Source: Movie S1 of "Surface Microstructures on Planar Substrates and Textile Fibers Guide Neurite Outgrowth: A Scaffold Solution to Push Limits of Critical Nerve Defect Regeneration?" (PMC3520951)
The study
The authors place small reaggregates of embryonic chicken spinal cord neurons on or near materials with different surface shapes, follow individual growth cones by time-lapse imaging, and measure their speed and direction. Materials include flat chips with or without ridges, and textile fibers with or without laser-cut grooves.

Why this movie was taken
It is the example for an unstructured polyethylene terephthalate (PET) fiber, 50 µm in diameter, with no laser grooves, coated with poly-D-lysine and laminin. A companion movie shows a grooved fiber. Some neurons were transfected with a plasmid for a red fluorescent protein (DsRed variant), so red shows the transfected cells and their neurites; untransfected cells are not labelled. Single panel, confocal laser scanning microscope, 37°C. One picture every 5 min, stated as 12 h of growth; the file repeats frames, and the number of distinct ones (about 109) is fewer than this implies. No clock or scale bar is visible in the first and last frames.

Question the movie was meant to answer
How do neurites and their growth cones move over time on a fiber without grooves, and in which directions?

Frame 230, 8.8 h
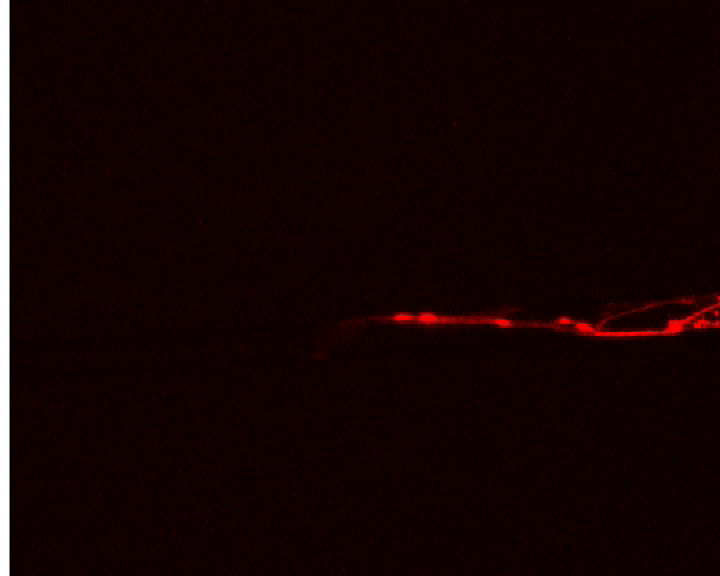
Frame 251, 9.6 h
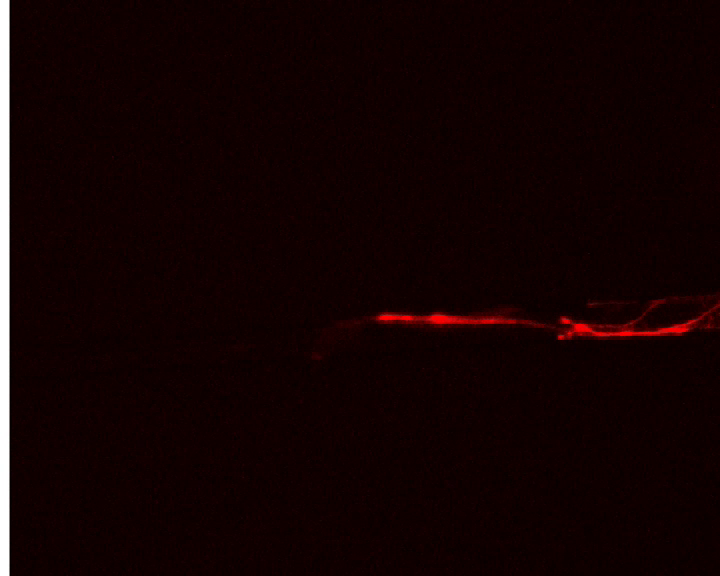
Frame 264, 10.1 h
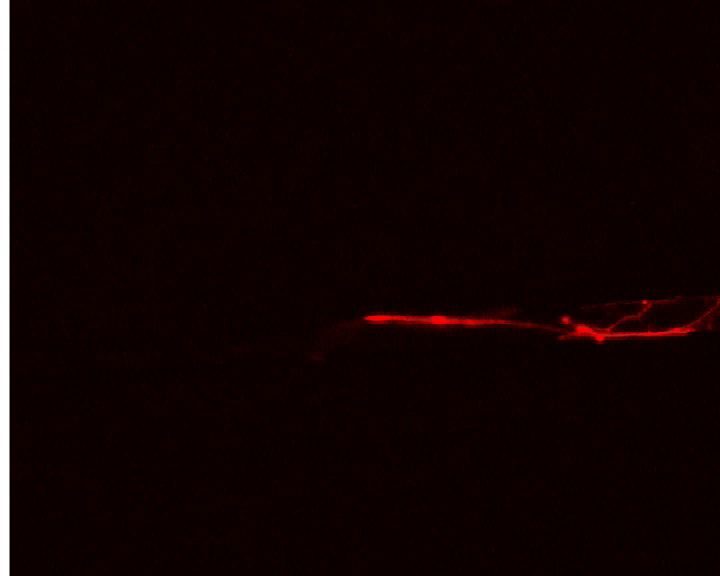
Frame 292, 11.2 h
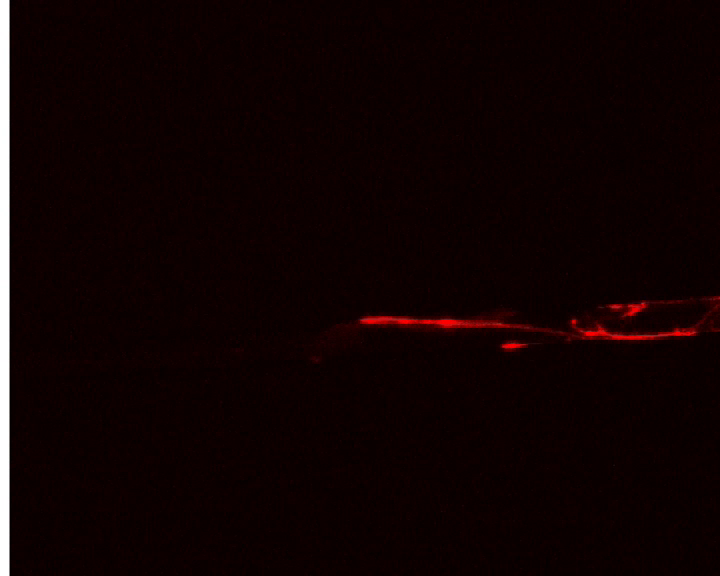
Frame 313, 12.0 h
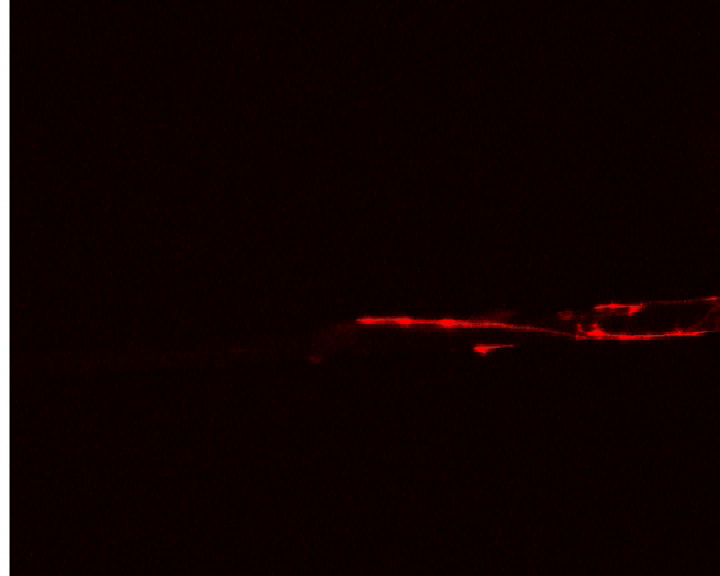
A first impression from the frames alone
The new growth cone may be a traveller along the main shaft, not a branch born at the knob. Frames: the main shaft is double behind the knob, and its outer strand already ends in a small spike beside the knob at 9.6 h. At about 9.9-10.1 h a small bright bump sits on the outer side of this strand behind the knob, and it is farther forward at 10.3 h. It is hard to see at 10.6 h, and the new growth cone lies just ahead of the knob by 11.0 h. By eye, one line of roughly constant speed joins the bump to the growth cone. Traced backward it could reach the large body that joined the shaft at 8.5-8.8 h, though less securely. Inference: a second neurite may have used the first as a track, passed the stalled knob and stepped off onto the fiber where the older shaft slants away. This competes with the notes' idea that the knob supplied a branch. Separation would mean that growth cone-fiber adhesion can win over growth cone-neurite adhesion at such a point.

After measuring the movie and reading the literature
New nerve tip may have ridden older neurite
In one event in one movie, a bright bump creeping along an older nerve fibre lines up in place and speed with a new growing tip that leaves for the bare textile fibre, but it is lost in the one image that matters and a brightness test there did not detect it, so a second neurite riding the first is only about as likely as not.

On a smooth 50 um PET fiber a neurite carries a stalled knob, and late in the movie a new growth cone appears ahead of it on the bare fiber. Did the knob sprout it, or did a second neurite arrive along the first? This is one event in one movie, and the decisive tests did not settle it.

The test that would show a crossing came out unhelpful. If a bright bump passed the knob in focus, the knob should brighten at frame 270. It did not, and it dimmed as the new tip appeared, which a sprouting knob would also do. Clipped pixels weaken the test. Nor could I show a strand laid down behind the bump.

What is seen is an alignment. A compact bump on the outer edge of the shaft lies at x 616, 600 and 592 in frames 258, 264 and 267, moving 8.3 px per image. The new tip runs from 568 at frame 273 to 514 at frame 292 at 8.9 px per image, and its line drawn back passes 5-7 px from the bump. Of about six multi-image outer-edge runs, only this one advances. In the image between, the outer spot is lost where it should overlap the knob, and the tip then stays faint for three images. Occlusion or focus around a curved fiber would do this; so would a bump that stops while a small spike, already there, starts to grow. A remnant of that spike stays behind as the tip leaves, and the late gain of the tip exceeds the knob's loss, which leans toward arrival but does not exclude a branch fed through the shaft.

Tracing the bump back to a large body that joined the shaft earlier is unsafe: the body did join and move forward, but the middle of the track is mainly the contact point of another thread. A wave inside the first neurite also remains possible.

The 12 h clock is doubtful: 100 distinct images at 5 min give about 8 h, as in Fig 3C. That figure shows the new tip without comment; Figs 5 and 7 give only pooled speeds, and I found no description of neurites following each other. Following and leaving axons is established, so at most this is one more case, about 0.5 likely. Movie S2 holds no comparable encounter. The adhesion argument is untested; two-colour labelling with z-stacks would decide.

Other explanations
1. Branch or filopodium from the knob's spike, unrelated bump stopping behind the knob: about 0.33. For: the spike came first; the bump is lost at step 86; the tip first shows at x about 568 beside the spike remnant and starts dim; no signal added at the crossing and the knob falls as the tip appears. Against: speed and position match; remnant stays; late gain exceeds knob loss.
2. Wave or packet moving along the first neurite and feeding a branch at the knob: about 0.1. For: growth-cone-like actin waves travel along shafts at 2-3 um/min (hippocampal neurons); no trailing strand seen. Against: a separate body with its own neurite did join the shaft just before. DsRed alone cannot separate this.
3. Contact point or tip of the dim upper thread: about 0.05 for the outer bump. Its contact moves about 3-4 px per image against 8, on the opposite side of the shaft, and the thread later pulls away while the tip advances. It does explain much of the apparent track at steps 79-82.
4. Drift, codec or repeated frames: under 0.02; they shift whole rows and do not make one local moving spot.

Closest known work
Nearest opened: PMC5478281 (passages). It states that growth cones may grow along other axons or detach from them (citing Honig 1998) and discusses differential adhesion; its own data are shaft zippering of mouse olfactory axons. Same: following and leaving in culture are established ideas. Left as new: one possible instance on a curved textile fiber, passing a stalled knob.
PMC2278142 (passages opened): zebrafish time-lapse of a growth cone fasciculating along a neighbouring axon; in vivo, no step-off onto a fiber.
PMC3043002 (passages opened): pioneer and follower, fasciculation and defasciculation of limb motor and sensory axons, population level.
PMC5741660 (passages opened): growth-cone-like actin waves, basis for rival 2.
PMC12848573 (not opened, opening seen): defasciculation at specific points in zebrafish lateral line regeneration.

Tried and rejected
Straight-line kymograph search: the null windows were saturated by static shaft signal, no significance value. Brightness-addition test at the knob: no addition seen, blunted by clipping. Trailing-strand test: rise not ordered in space, inconclusive. Continuous back-trace to the body: mixed with the thread contact at steps 79-82; one line over 71-95 fits worse (rms 6.5 px, slope from 5.7 to about 9.3 px per image). First S2 kymograph was off the fiber and was redone. No physical speed given: scale bar length not found in the text read and interval ambiguous.

